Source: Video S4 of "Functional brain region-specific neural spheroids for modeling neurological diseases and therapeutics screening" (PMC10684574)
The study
The authors mix already differentiated human iPSC-derived neurons and astrocytes in set ratios, let them aggregate without a scaffold in round-bottom low-attachment wells, and use calcium imaging to compare spheroids of different cell composition, disease models and drug treatments.

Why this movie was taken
It is part of the basic description of live spheroids at the level of individual cells. It shows one "prefrontal cortex-like" (PFC-like) spheroid: 90% neurons (of these, 70% glutamatergic and 30% GABAergic) and 10% astrocytes, kept for about 3 weeks. No drug treatment is mentioned. The spheroid was incubated for 2 h in Cal6, a calcium dye (shown in grey, brighter when calcium rises); the dye does not tell cell types apart. Single panel, spinning-disk confocal, 20x water objective; the methods give a focal plane 55 µm above the well bottom. 480 frames at 1.6 frames per second, about 5 min; the printed clock is read as min:s. Playback is 7 frames per second. Scale bar 150 µm.

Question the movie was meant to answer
Does the calcium signal change over time in this spheroid, where, and how do changes in different parts relate to each other in time?

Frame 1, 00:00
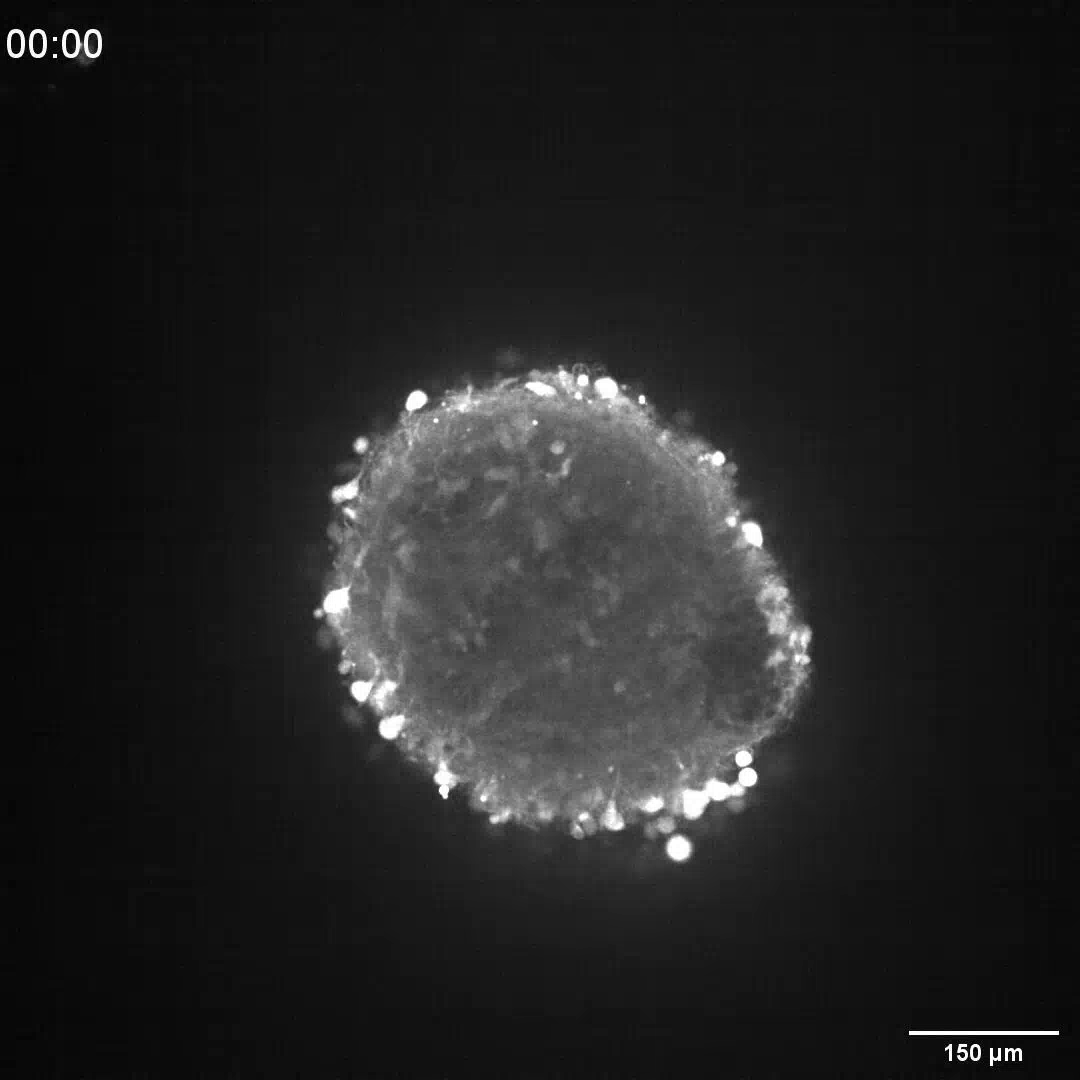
This spheroid is a small, self-assembled neural network: about nine in ten of its cells are neurons, mostly glutamatergic with a GABAergic minority, and the rest are astrocytes. When neurons fire, voltage-gated channels and NMDA receptors let calcium in. Glutamate synapses can recruit neighbours into shared bursts, while GABA synapses normally limit and shape them, although GABA can excite immature neurons. Astrocytes clear glutamate and produce slower calcium rises, largely from internal stores. With no drug mentioned, the recording probes spontaneous activity: whether cells fire alone, as a travelling wave, or together. At 1.6 frames per second, Cal6 can report bursts but not single spikes.

At the start, the interior is dim and fairly even, with faint cell bodies, so no widespread calcium rise is evident, though one frame cannot define the resting level. A fibrous mesh, probably neurites, wraps the margin, and some rim cells taper into a process pointing inward, as neurons do. The brightest cells sit at the surface, where dye enters most easily, so their brightness need not mean firing. The smooth, round ones, including one just outside the margin, may be stressed or dying cells with sustained high calcium. Only changes over time can separate these possibilities.

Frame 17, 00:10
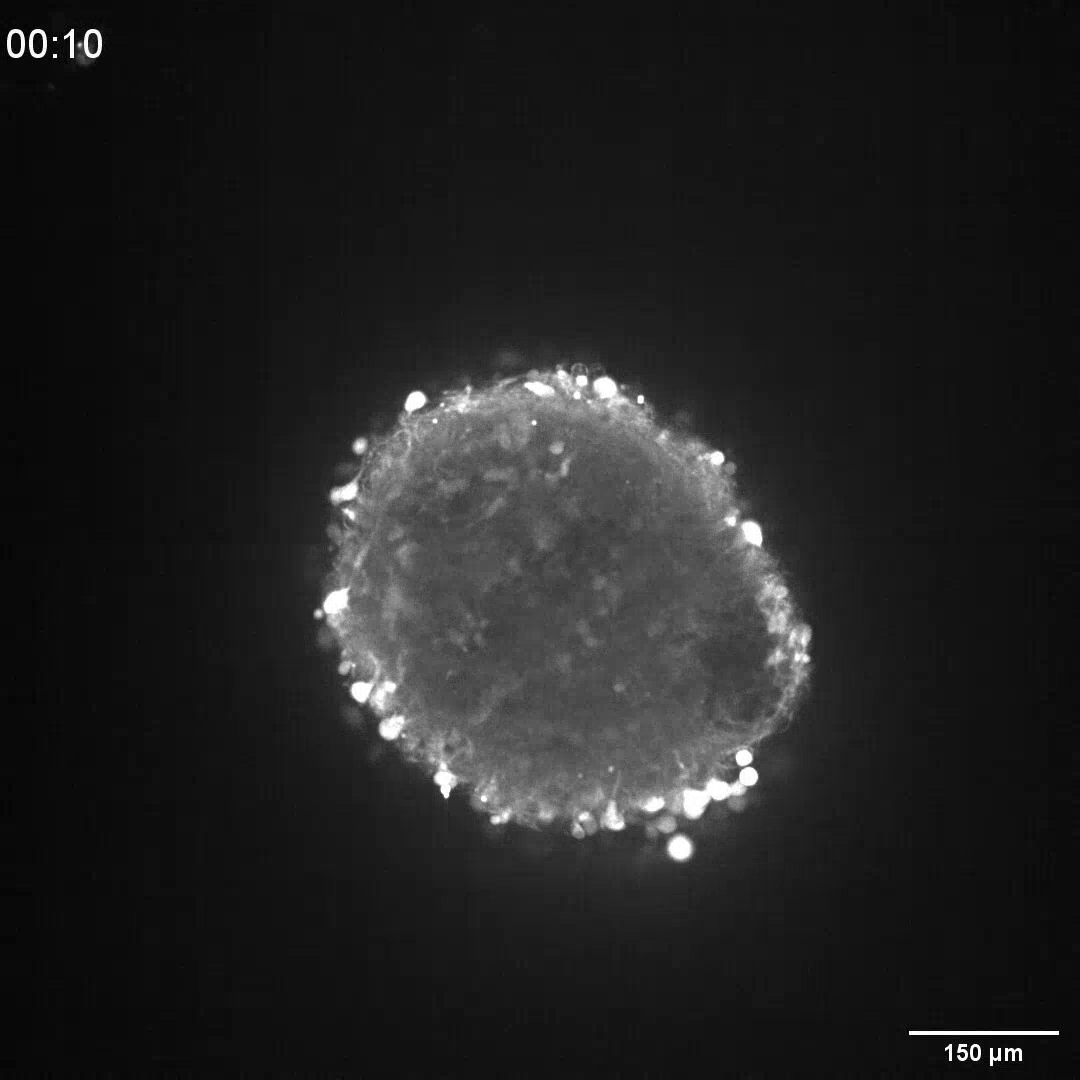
The spheroid fires as one network: calcium rises across nearly all of it twice in ten seconds, near 00:01 and 00:06, and falls back between and after. The interior and neurite-rich margin brighten together with no visible leading edge, so any travelling wave is too fast to resolve here. Each rise takes at most a second or two and the fall several seconds, which fits a burst of firing followed by pumps and exchangers clearing calcium. Recurrent glutamate synapses probably recruit the population, with inhibition, synaptic depression or adaptation ending each burst. Such speed and synchrony suggest neurons rather than slow astrocyte signals.

The diffuse glow probably combines calcium in densely packed neurites with out-of-focus cells, since few individual bodies stand out. A pocket beside one flank stays darker, perhaps holding fewer or poorly loaded cells. The round surface cells stay bright, but near-saturation could hide their transients. The dim opening frame now looks close to the resting level.

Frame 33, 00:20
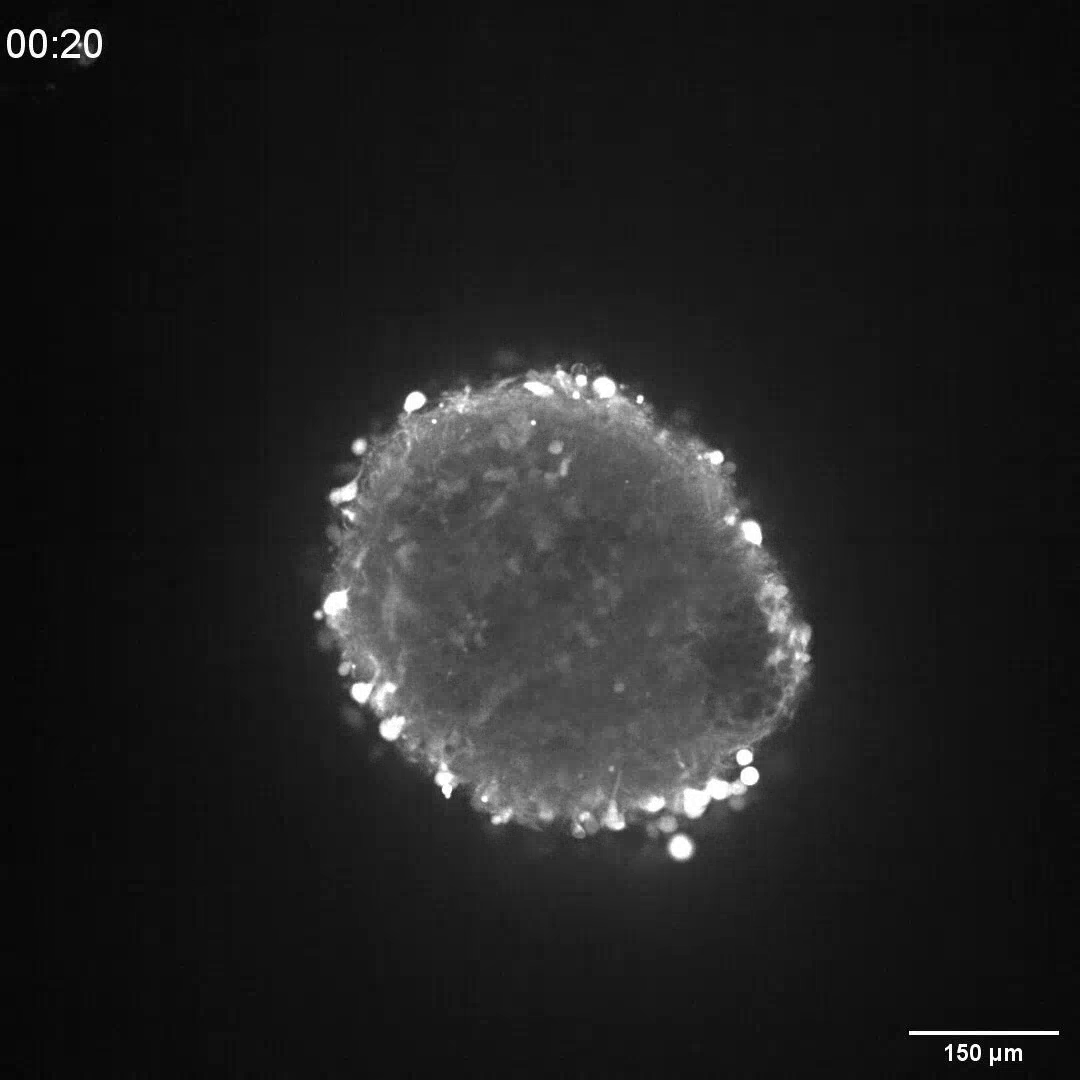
The network is bursting rhythmically: two more spheroid-wide calcium rises, near 00:11 and 00:16, extend the earlier pair into a series about five seconds apart. Each begins from a dim interior, brightens the core and neurite-rich margin together within about a second, then fades over three to four seconds; by 00:20 the spheroid is again near its resting level. This sharp rise and slower fall argues against flickering illumination.

Such regularity suggests that recovery after each burst sets the pace. Vesicle refilling at glutamate synapses, or the decay of calcium-activated potassium currents, probably restores excitability until a few neurons can reignite the rest. The firing itself may be much shorter than the signal, because calcium clearance and dye unbinding prolong the fall.

The same flank pocket stays relatively dark through both bursts, consistent with a lasting difference in cells or dye. The round surface cells show no clear transients, so their activity remains unresolved.

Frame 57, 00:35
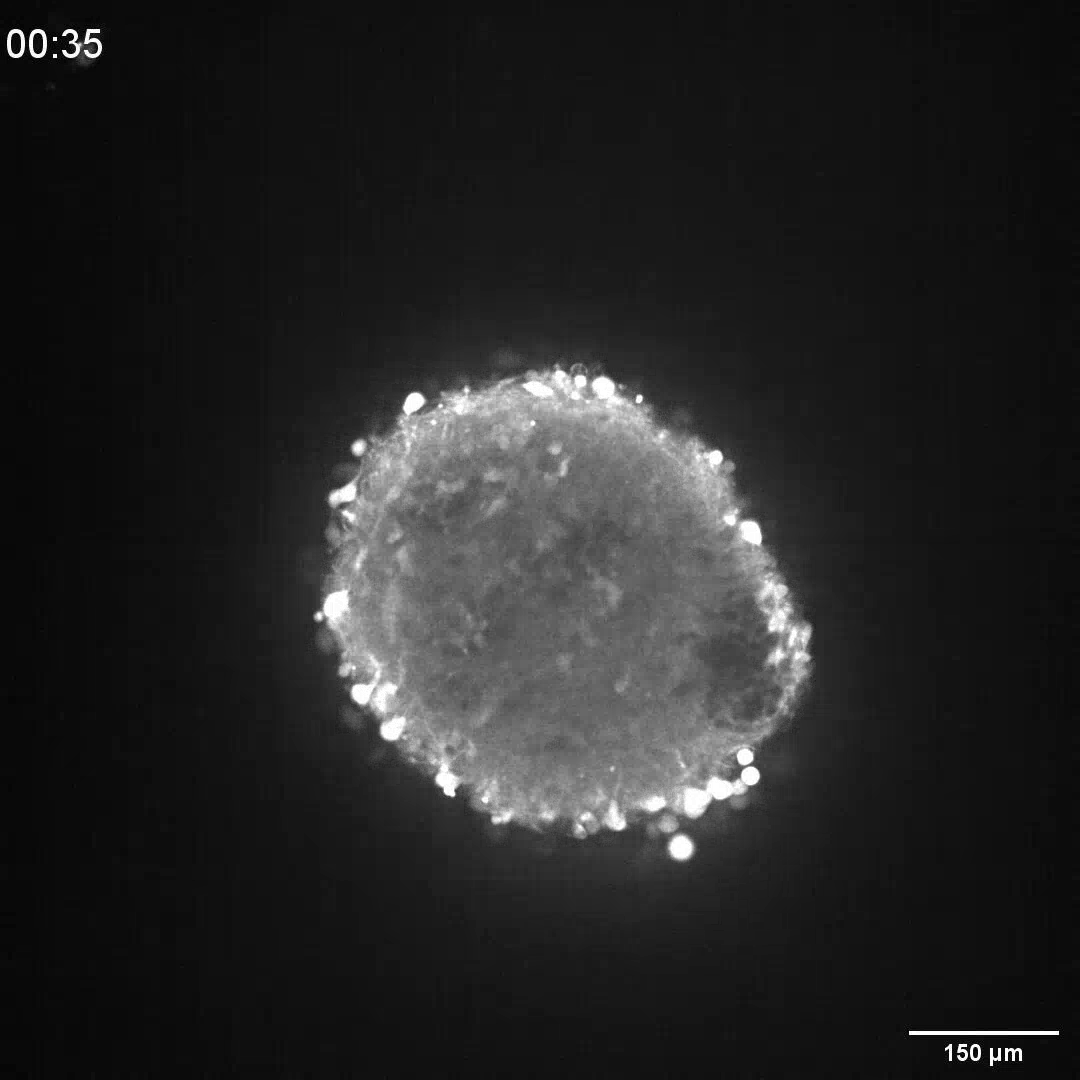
The network fires four more spheroid-wide bursts, at about 00:21, 00:25, 00:30 and 00:35, and holds its rhythm at 4.6 to 4.9 seconds. After each burst calcium drains almost fully, and the next begins only from this low state. Pumps and exchangers therefore finish most of their work within one cycle, and the network does not re-ignite early. Core and neurite-rich margin rise together, so coupling holds across the tissue. Such even spacing suggests that a recovery process of fixed length, in synapses or in membrane currents, decides when the neurons can fire again.

At 00:35 the material between cell bodies brightens most. Somata and a tapering process at the margin, distinct at rest, partly merge into it, while small dark profiles stand out. This supports a large contribution from packed neurites, where calcium channels and synapses are dense, though out-of-focus light adds to it. The flank pocket remains dark and shows dark, rounded, cell-sized outlines near the rim, probably poorly loaded cells or gaps. The round surface cells stay steadily bright.

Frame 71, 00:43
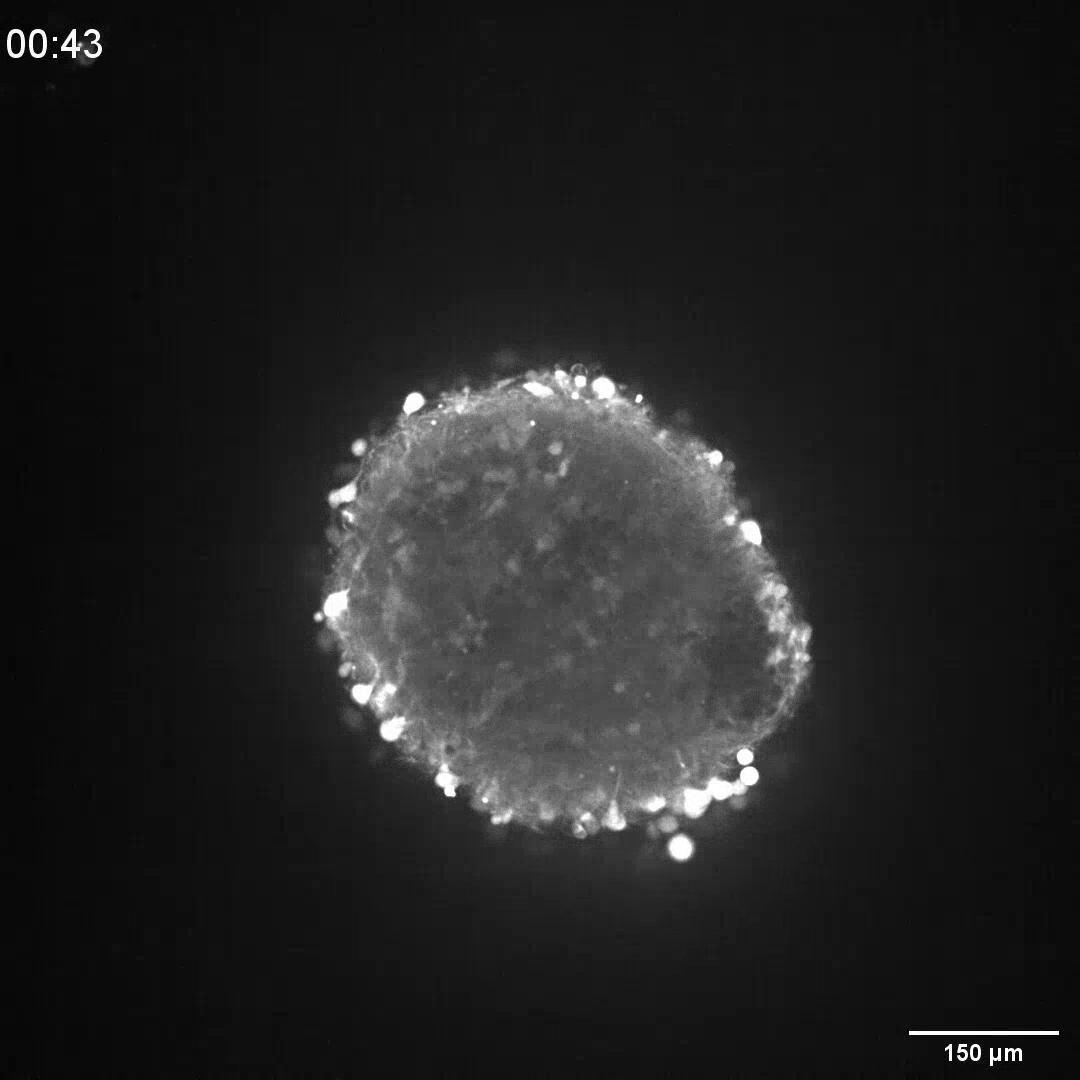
The network completes another burst cycle: calcium falls from its 00:35 peak to a low near 00:38, rises again across core and margin by about 00:40, and drops by 00:43. This rise, about five seconds after the last, supports a continuing rhythm, with recovery between bursts probably still setting the pace. No leading edge is resolved.

As calcium clears, the haze between cells fades most, while scattered rounded somata and the tapering rim process stand out again. Thin neurites probably gain and lose calcium readily because they have much membrane for their volume, whereas somata may change less or more slowly. Steady dye brightness in some cell bodies could give the same contrast.

The dark flank pocket stands out strongly at 00:35 but less at 00:43, as the surrounding tissue dims towards its level. Its darkness therefore partly reflects a smaller rise during bursts, perhaps from fewer active neurites, although poor dye loading would also shrink its signal. The bright, round surface cells still show no clear transients.

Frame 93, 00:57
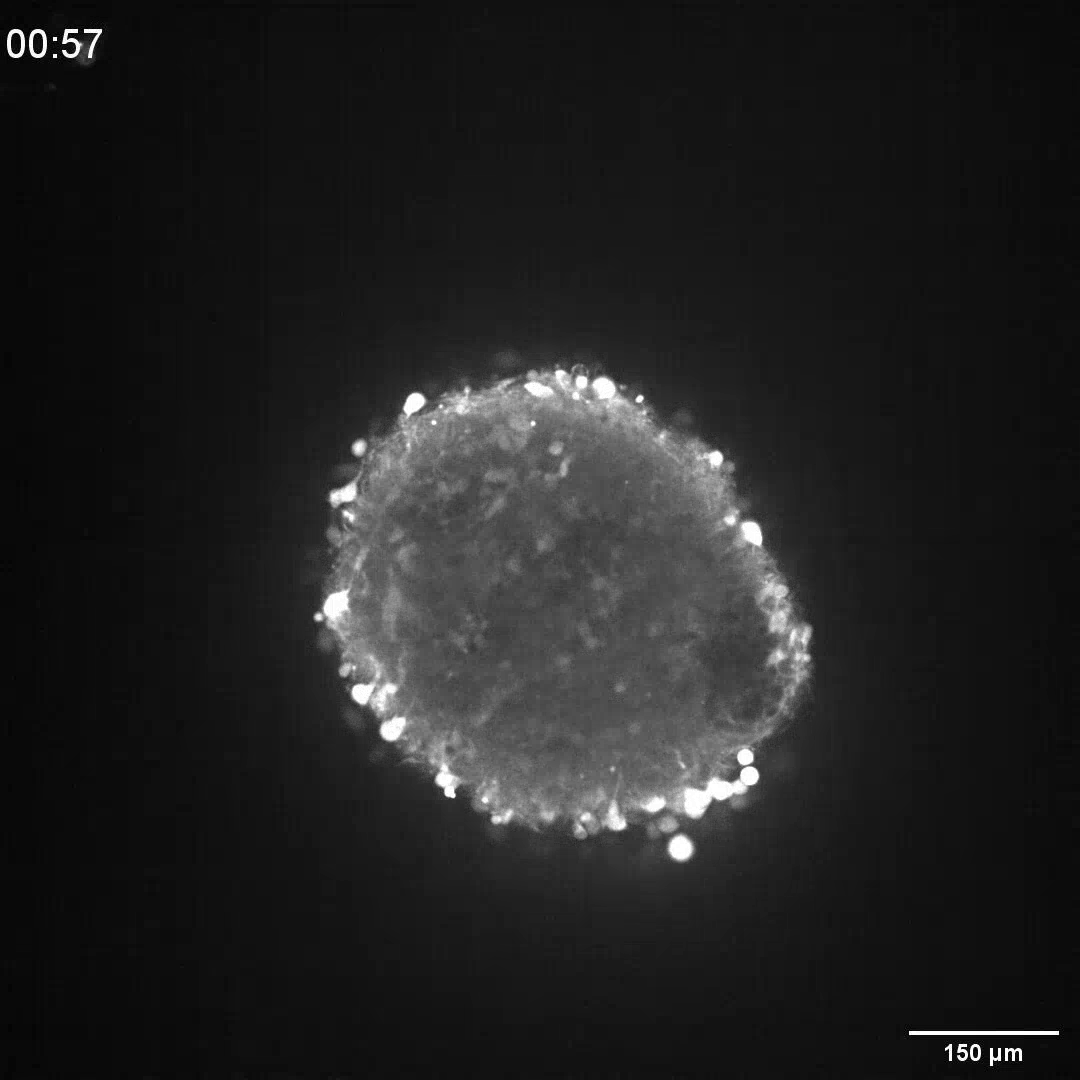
The network keeps bursting as a unit: calcium peaks across core and margin near 00:44, 00:49 and 00:53, drains to its resting level between, and is low again by 00:57. Spacing is 4.6 to 4.8 seconds and the three peaks are similar in height, so the balance between recovery and re-ignition looks stable over this first minute. One moment at 00:48 falls inside a rise. The interior has then covered a little over half of its climb and the margin a little under half. The burst may therefore start in the interior and reach the margin within tens of milliseconds, although a slower rise in the margin would look similar.

Beneath the margin at the upper pole, a group of rounded cell bodies stays visible through peaks and troughs, as it has from the start. One of them brightens slightly in the low near 00:53 and falls back by 00:57, perhaps a small calcium rise of its own in a neuron or astrocyte; Cal6 cannot say which. The flank pocket again contrasts most when its neighbours brighten, supporting a weaker response there, and the bright surface cells remain steady.

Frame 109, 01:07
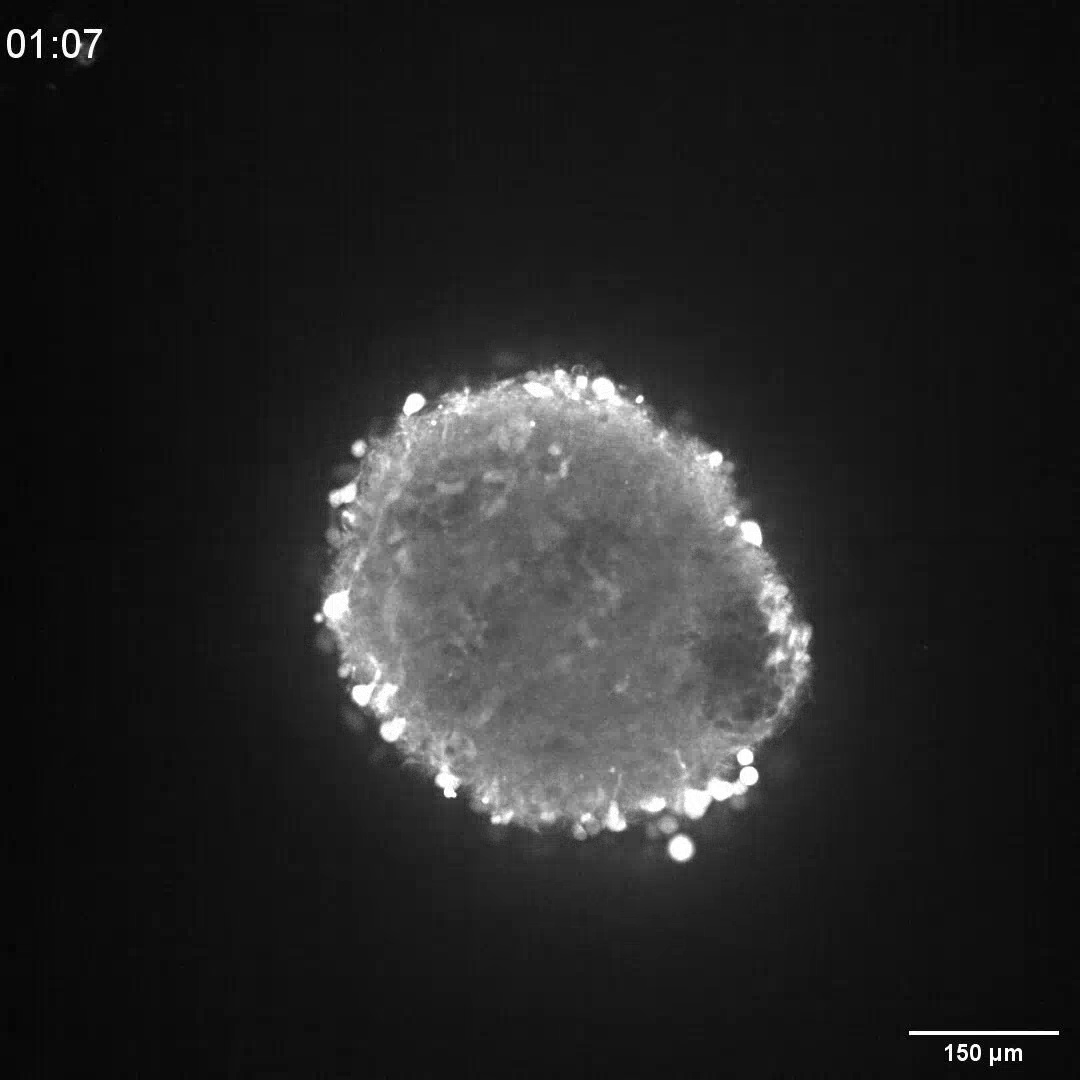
The network fires three more spheroid-wide bursts, near 00:58, 01:03 and 01:07, each climbing from a fully cleared low to about the same height. The intervals are 4.5 to 4.6 seconds. The cycle has thus shortened slightly from 4.9 seconds in the first 20 seconds without losing its regularity. A small gain in excitability or slightly faster recovery could do this. The burst at 01:07 is simply caught at its peak.

One interior cell, a triangular body inward from the elongated cells of the upper pole, does something extra. With the 00:58 burst it rises well above its surroundings and stays raised for about four seconds, whereas at ordinary bursts it hardly stands out more than at rest. Its rise starts with the network burst, so it was probably recruited by it, as a neuron that fired more than usual or an astrocyte that responded to released glutamate.

The rounded cell bodies beneath the upper pole remain distinct through both troughs and peaks. The flank pocket again brightens less at 01:07, and the bright surface cells stay unchanged.

